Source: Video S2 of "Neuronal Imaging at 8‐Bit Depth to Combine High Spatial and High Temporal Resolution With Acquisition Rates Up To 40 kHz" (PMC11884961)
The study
The authors test whether a fast CMOS camera recording at 8-bit depth, with neighbouring pixels summed afterwards, can follow calcium or voltage signals in mouse brain slices.

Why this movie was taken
It is the large-field calcium example. A hippocampal slice (C57BL/6j mouse, about 5 weeks old) is stained with the calcium indicator Fluo-4 AM and perfused with 10 µM bicuculline, a GABA-A receptor antagonist that blocks synaptic inhibition. An electrode on the mossy fibre pathway delivers six pulses at 100 Hz. Single panel: grey is the transmitted-light image; overlaid colour is the fractional fluorescence change (ΔF/F0), from 0.7% (blue end) to 2.8% (dark red); lower values are not drawn. The colour maps are heavily smoothed. Frames are 2 ms apart, each averaging four frames captured at 2 kHz. Camera pixels were about 1 µm, but the movie is rescaled, with no scale bar, clock or pulse marker.

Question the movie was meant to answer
Where and when does calcium fluorescence change around the stimulating electrode when inhibition is blocked?

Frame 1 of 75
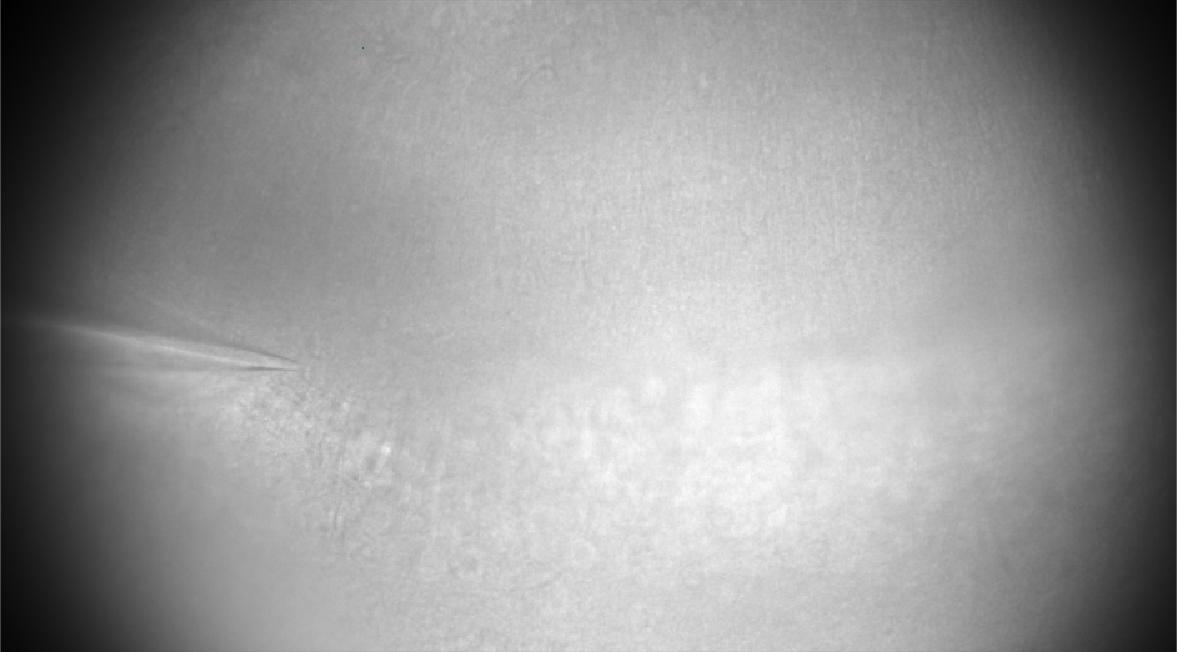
The slice preserves part of the hippocampal circuit in which dentate granule cells send their axons, the mossy fibres, to CA3 pyramidal neurons. Spikes open voltage-gated calcium channels in mossy fibre boutons, and the calcium that enters triggers glutamate release. From other work, these synapses facilitate strongly during short trains, and mossy fibres also excite interneurons, whose GABA normally curbs pyramidal firing within milliseconds. CA3 pyramidal cells excite one another and, through Schaffer collaterals, CA1, so that brake limits spread. Bicuculline blocks the GABA-A part of it, leaving slower GABA-B inhibition.

Six pulses, 10 ms apart, will test how far and how fast excitation travels. Fluo-4 pools calcium in axons, boutons, dendrites and somata. AM loading also fills glia, but in closely related recordings tetrodotoxin abolished the fast signal, so it comes from spiking neurons over a largely glial background (PMC11727817).

For now the tissue is at rest: no region exceeds the 0.7% threshold, so disinhibition alone is not producing a detectable discharge at this moment, though smaller changes would be hidden. The pipette's tip rests beside a grainy band, probably densely packed cell bodies. In the related study it sat at the end of stratum lucidum, where mossy fibres finish, with CA1 beyond; that layout probably applies here, but transmitted light alone cannot confirm it.

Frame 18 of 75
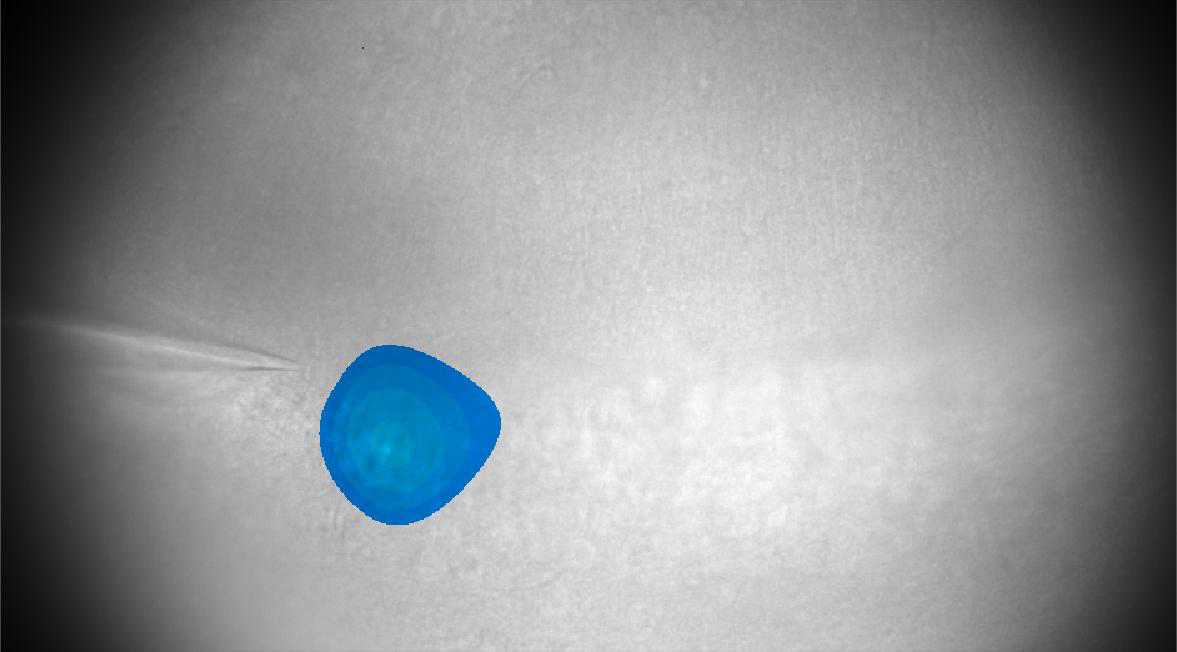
Spikes evoked by the train have now raised calcium in one compact region just beyond the electrode. The tissue stayed below threshold through 32 ms; then, within a single 2 ms step, Fluo-4 crosses it in one patch peaking at only about 0.85%. Such an abrupt start suggests the first pulse or two opening voltage-gated calcium channels, not a long build-up over many pulses. If the train began after the first frame, at most four pulses have been delivered.

The response is strongest at the grainy band, a short way from the tip, and weakens outward, reaching farthest on the side away from the pipette. That fits mossy fibres carrying spikes to boutons and CA3 targets, though directly excited cells or uneven dye loading could also shift the peak. Smoothing rounds the patch, so its edge does not mark a cell boundary. The rest of the field stays below threshold: despite blocked GABA-A inhibition, no widespread discharge is detectable yet.

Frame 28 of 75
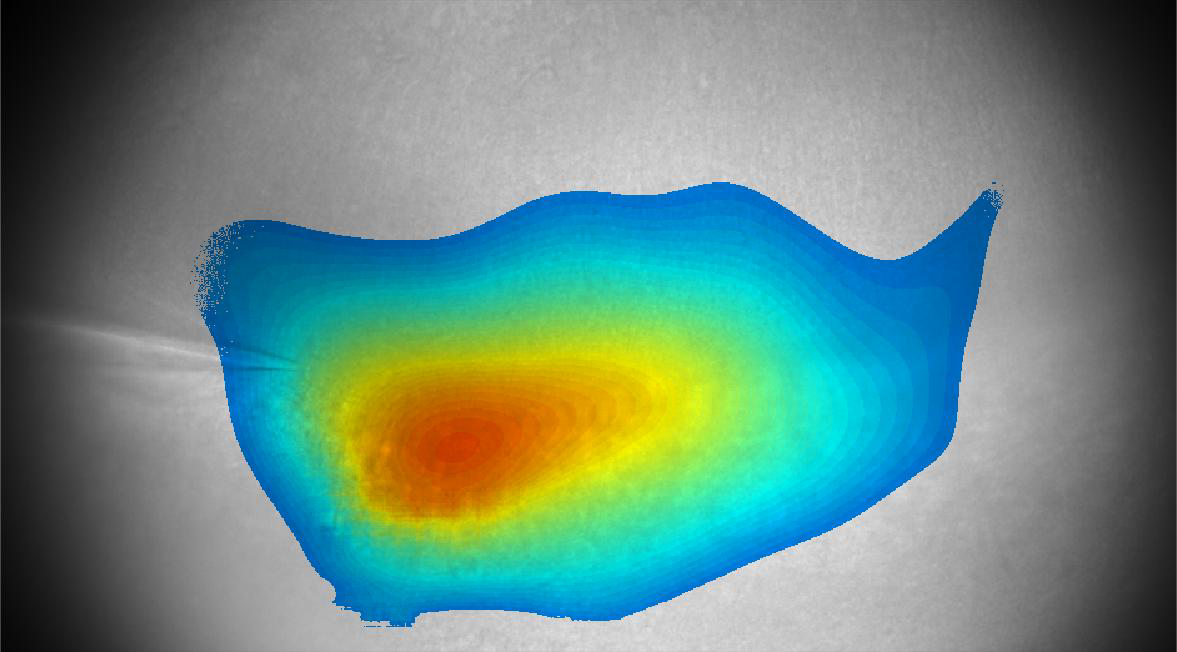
Excitation has now engaged a long stretch of tissue, and calcium is still rising. In 20 ms the Fluo-4 response climbs from about 0.85% to about 2.2% and extends far along the mottled band, away from the electrode. The far side advances fastest in the first 4 ms, then more slowly, while the core keeps strengthening and its peak shifts slightly away from the tip.

Calcium itself diffuses only a few micrometres in this time, so spikes and synapses must carry the spread. Mossy fibres probably drive CA3 cells, which excite one another and, through Schaffer collaterals, CA1. In the drug-free companion recording, with a different electrode placement, the response at this moment covers less than half this area and reaches about half as far, which fits a lost GABA-A brake but is not a paired test.

Much of the outward march is weak response rising past threshold: the downstream band follows the core almost in step, and only the farthest tissue lags, by a few milliseconds. Smoothing and scattered light widen it too, and the thin extension at the dim far margin may be noise.

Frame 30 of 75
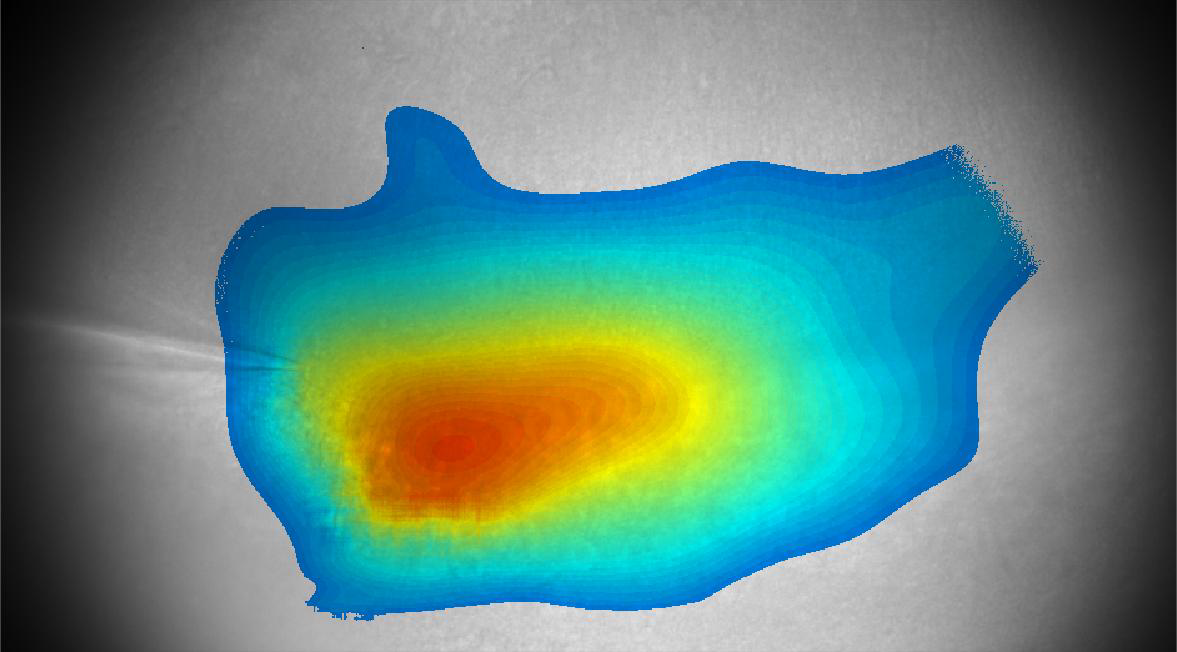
Calcium is still building along the pathway, but over these 4 ms the gain comes mainly downstream rather than at the core. The Fluo-4 peak rises only slightly and stays in place, while the strongly responding zone lengthens along the mottled band, away from the electrode. Beside the pipette the margin barely moves. This asymmetry suggests that spikes are still adding calcium in axons and their CA3 targets farther along, with recurrent CA3 excitation a possible contributor. Near the peak, clearance or partial dye saturation may be starting to offset entry, though 4 ms is too short to tell.

The thin far extension I called possible noise has persisted and broadened steadily, which favours a real weak response, although dim tissue there still makes ΔF/F0 unreliable. A new lobe on the flank nearer the electrode appears only in the last 2 ms. It could be neighbouring tissue just passing 0.7%, or smoothed noise; other low-level margins also shift both ways, so recruitment there is unproven.

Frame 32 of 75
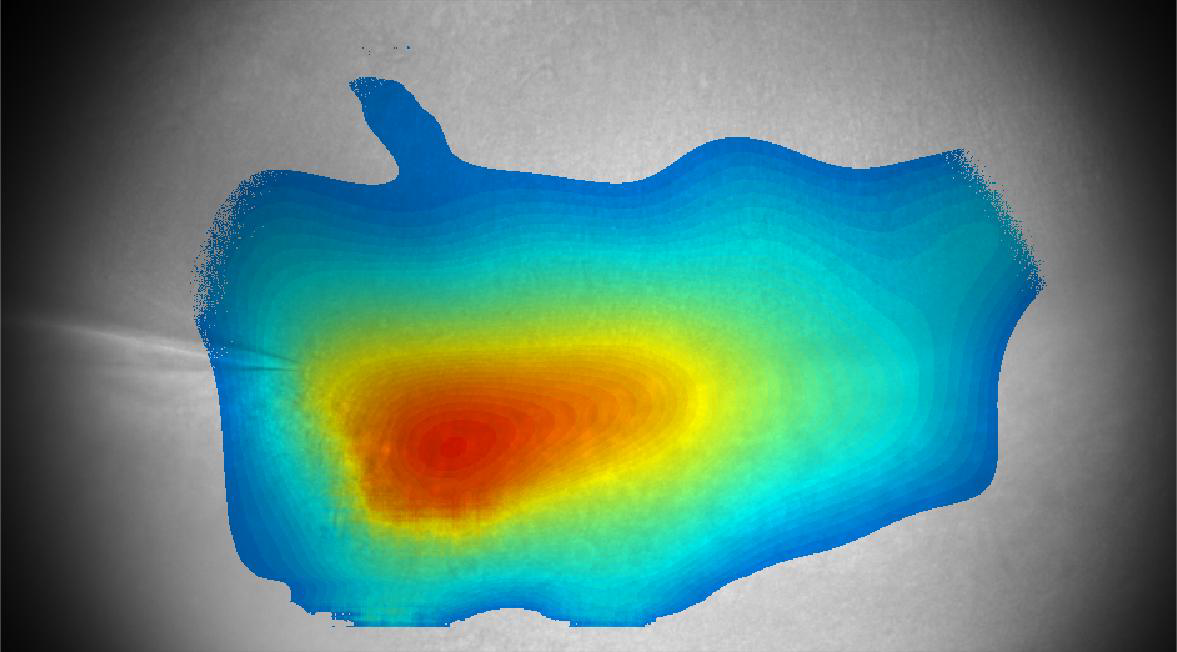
Excitation is still loading calcium into the pathway faster than cells can clear it, and the core is gaining again. Over these 4 ms the Fluo-4 peak climbs modestly to roughly 2.3% without moving, which weakens my suggestion that entry there was already being offset. The strongest zone hardly lengthens now. Instead, moderate responses spread farther downstream and into the flanking tissue, and the margin beside the pipette edges outward. Spikes are probably still arriving in axons and CA3 targets already engaged, with weaker activity building in their dendrites or neighbours, though scattered light from the brighter core would also raise the surroundings.

Pulse timing is unmarked, so the train may still be running; continued rise is not yet evidence of self-sustained CA3 firing. The flank lobe I noted changes shape and position every 2 ms, so it is better read as noise near threshold than as recruited tissue. The far extension persists and strengthens slightly.

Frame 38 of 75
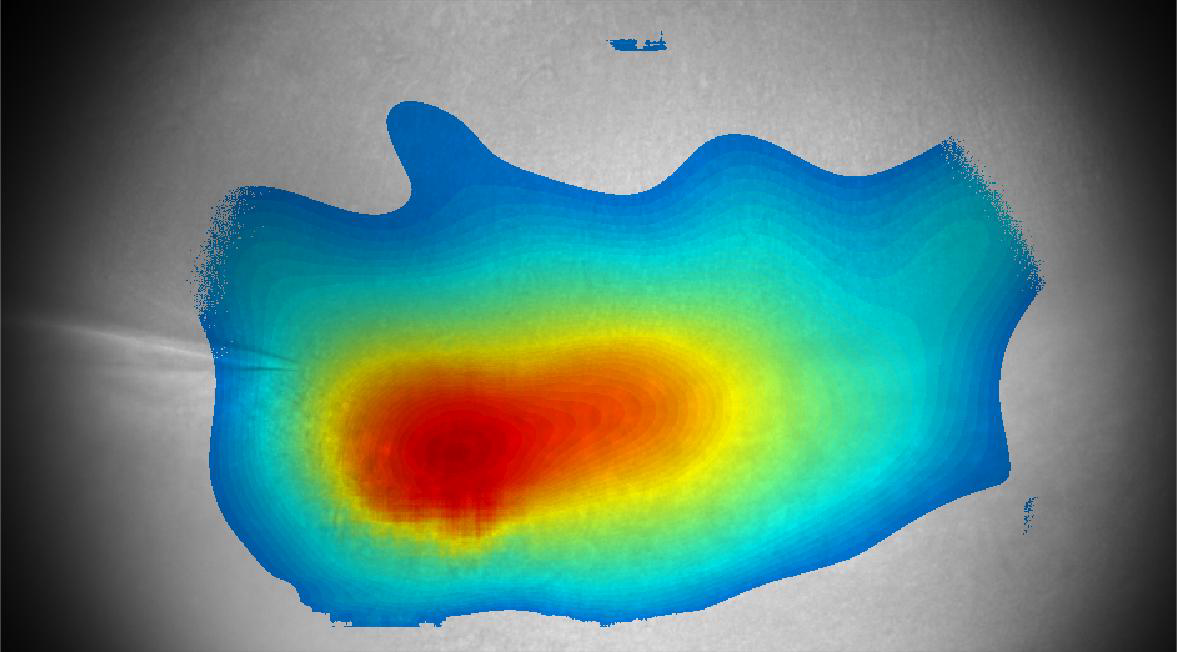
Calcium is still accumulating, but the active territory has nearly stopped growing. Over 12 ms the Fluo-4 peak climbs from about 2.3% to 2.5%, without clearly moving. The gain comes in steps: an early rise of about 0.1 percentage points, a level stretch of about 8 ms, then another 0.1 in the last 2 ms. Two steps 10 ms apart match the pulse interval and probably reflect successive pulses, each adding calcium before the last is cleared, although the second rests on one frame so far. The drug-free companion recording shows the same 10 ms staircase more plainly.

The downstream band gains about as much as the core but lengthens little, while the outer margins shift back and forth without net advance. Spikes are therefore probably reloading axons and cells already engaged rather than recruiting distant ones. Even with GABA-A inhibition blocked, finite connections and remaining brakes such as GABA-B could limit spread. With onset unmarked, the train could still be running or close to its end, so self-sustained CA3 firing remains unproven.

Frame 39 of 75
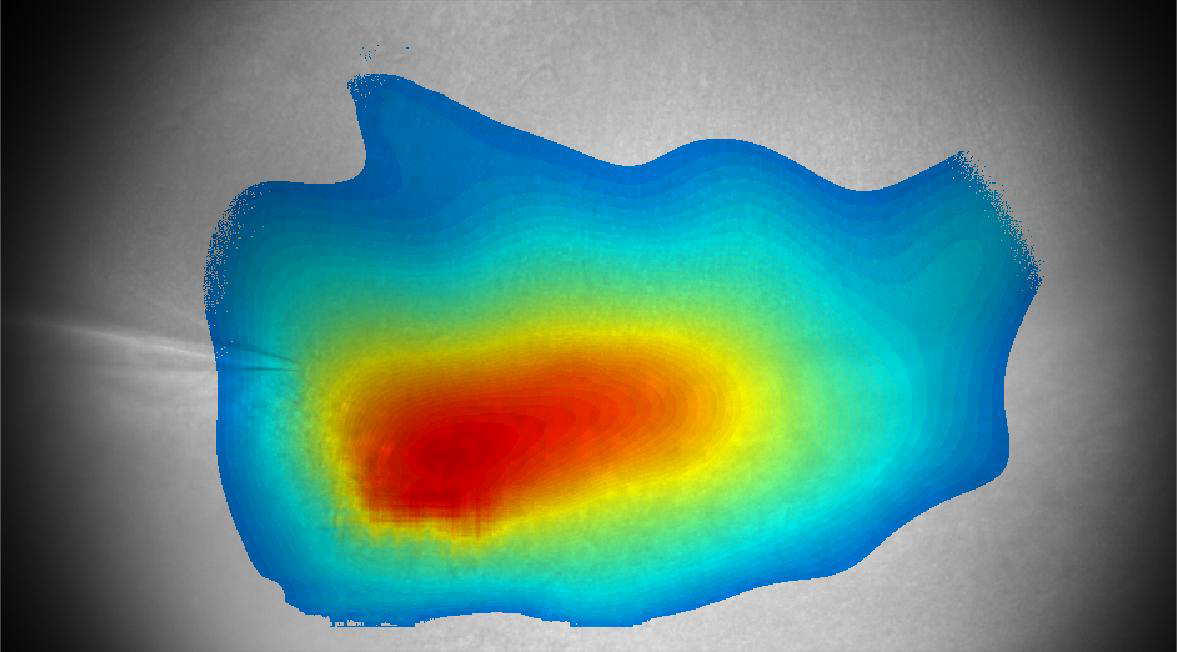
Calcium in the active pathway is holding near its maximum so far. Over these 2 ms the Fluo-4 peak slips very slightly, staying close to 2.5%, while the strongly responding band beyond it strengthens, making the high-calcium zone more elongated away from the electrode. That could reflect cells farther along still taking up calcium while entry near the electrode pauses between pulses, but one 2 ms step cannot establish this.

The small dip at the core is probably noise: in other work, Fluo-4 signals in slices usually decay over tens to hundreds of milliseconds, so clearance should barely show in 2 ms. The core still lies above its level before the last rise, as a pulse-driven step followed by a short shelf would leave it. The territory as a whole is not growing. The lobe on the near flank changes shape again and isolated weak patches vanish, as expected of noise near 0.7%.

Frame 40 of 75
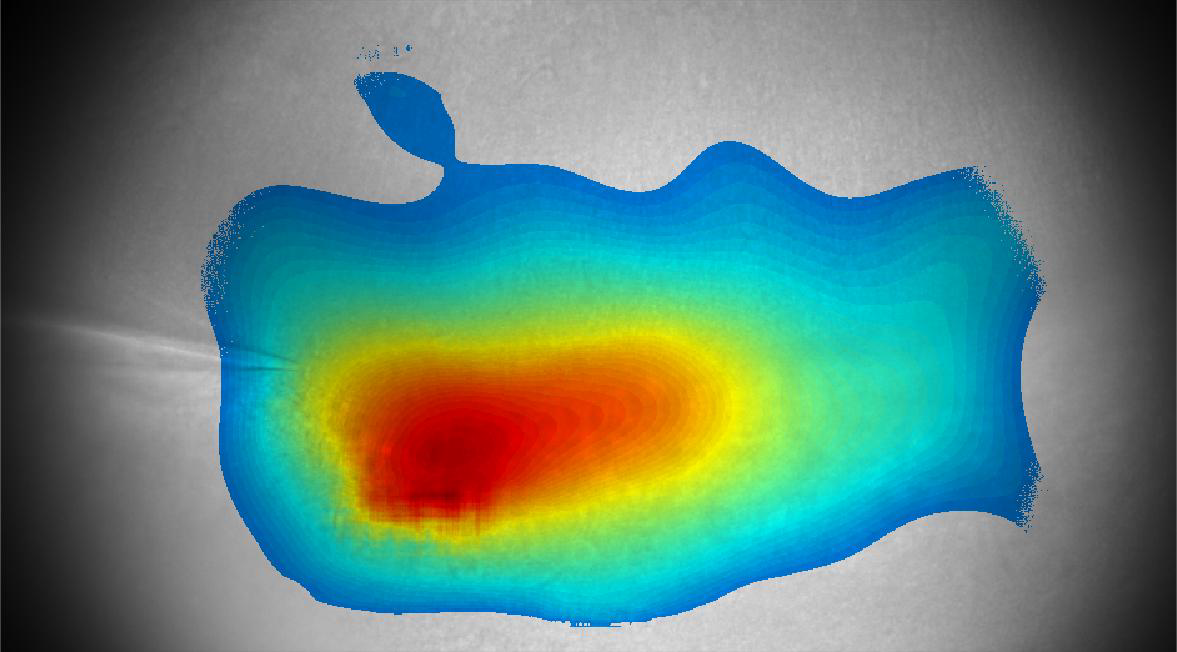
Calcium in the active pathway remains near its highest level so far, with entry and clearance roughly balanced on this timescale. Over these 2 ms the Fluo-4 core recovers to a little above 2.5% and becomes rounder, while the strongly responding band downstream weakens a little. That reverses the previous step, so the elongation I linked to continuing uptake in cells farther along was probably frame-to-frame noise, as was the core's dip.

The small intense strip at the core's edge lies where the map is streaky and blocky, so it is not good evidence for a separate group of cells. At the far end weak responses reach slightly farther, but the near-flank lobe has shrunk to a narrow-necked patch; neither shift shows recruitment or silencing. Even with GABA-A inhibition blocked, the strong response stays confined to the same stretch of tissue. A shelf this brief could be the gap between two pulses or slow clearance after the last.

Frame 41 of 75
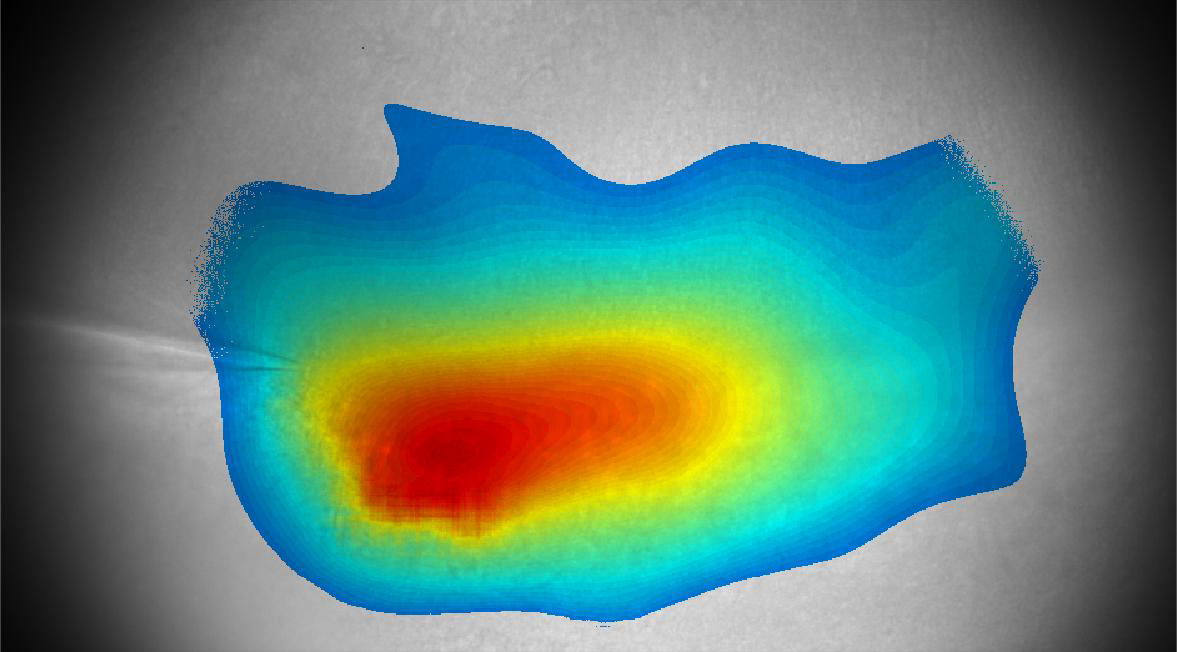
Calcium in the active pathway shows no sustained fall or further spread over these 2 ms. The Fluo-4 core dips very slightly, at about 2.5%, without moving, and the strong downstream band barely changes. This again looks like frame-to-frame noise rather than the start of clearance. The intense strip at the core's edge has gone, which supports reading it as a processing artefact and not a group of cells.

The narrow-necked patch on the near flank is replaced by a broad, weak shoulder, while the far margin advances in one place and retreats in another, so neither shows recruitment.

Timing now helps: if the train evoked the response already visible at 34 ms, its sixth pulse, 50 ms after the first, falls no later than about 84 ms. At 80 ms at most one pulse can still be due. If the core's last rise, at 74 ms, marked the fifth pulse, the sixth should show in the next few milliseconds. Calcium that keeps rising well beyond this point would favour self-sustained CA3 firing, whereas a slow decline would fit clearance.

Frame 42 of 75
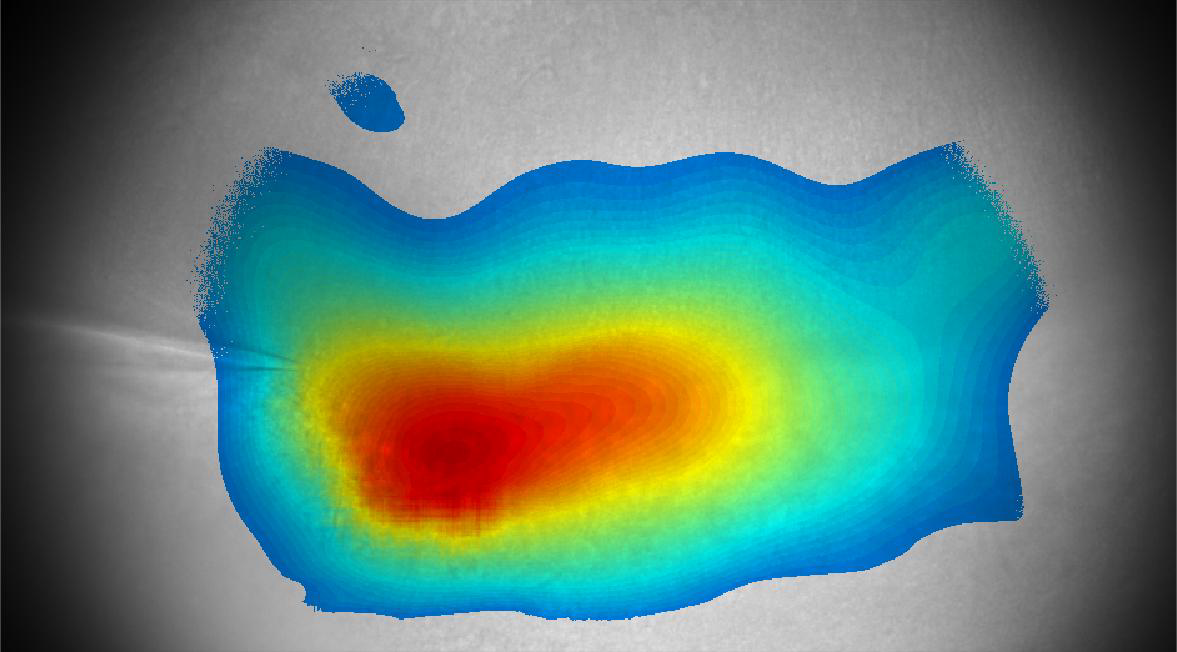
Calcium in the active pathway is still on a shelf. The Fluo-4 core edges back up within the narrow range it has held since 74 ms, about 2.5%, without moving, while the strong band downstream barely changes. The same seesaw appeared two frames ago, so it is better read as noise around a steady level than as calcium passing between cell groups.

Over the last 8 ms the core has shown no clear net gain. That is still less than one pulse interval, and the core paused just as long before its last rise, so the shelf may simply be the gap before the next pulse. Entry and clearance roughly cancel meanwhile; if the train is already over, the signal should soon turn down. Nothing yet indicates a self-sustained CA3 discharge.

On the near flank, the weak shoulder breaks into a notch and an isolated patch, while tissue above the pipette strengthens slightly. Such reshaping within 2 ms is too fast for calcium clearance, so it does not show cells falling silent or being recruited.

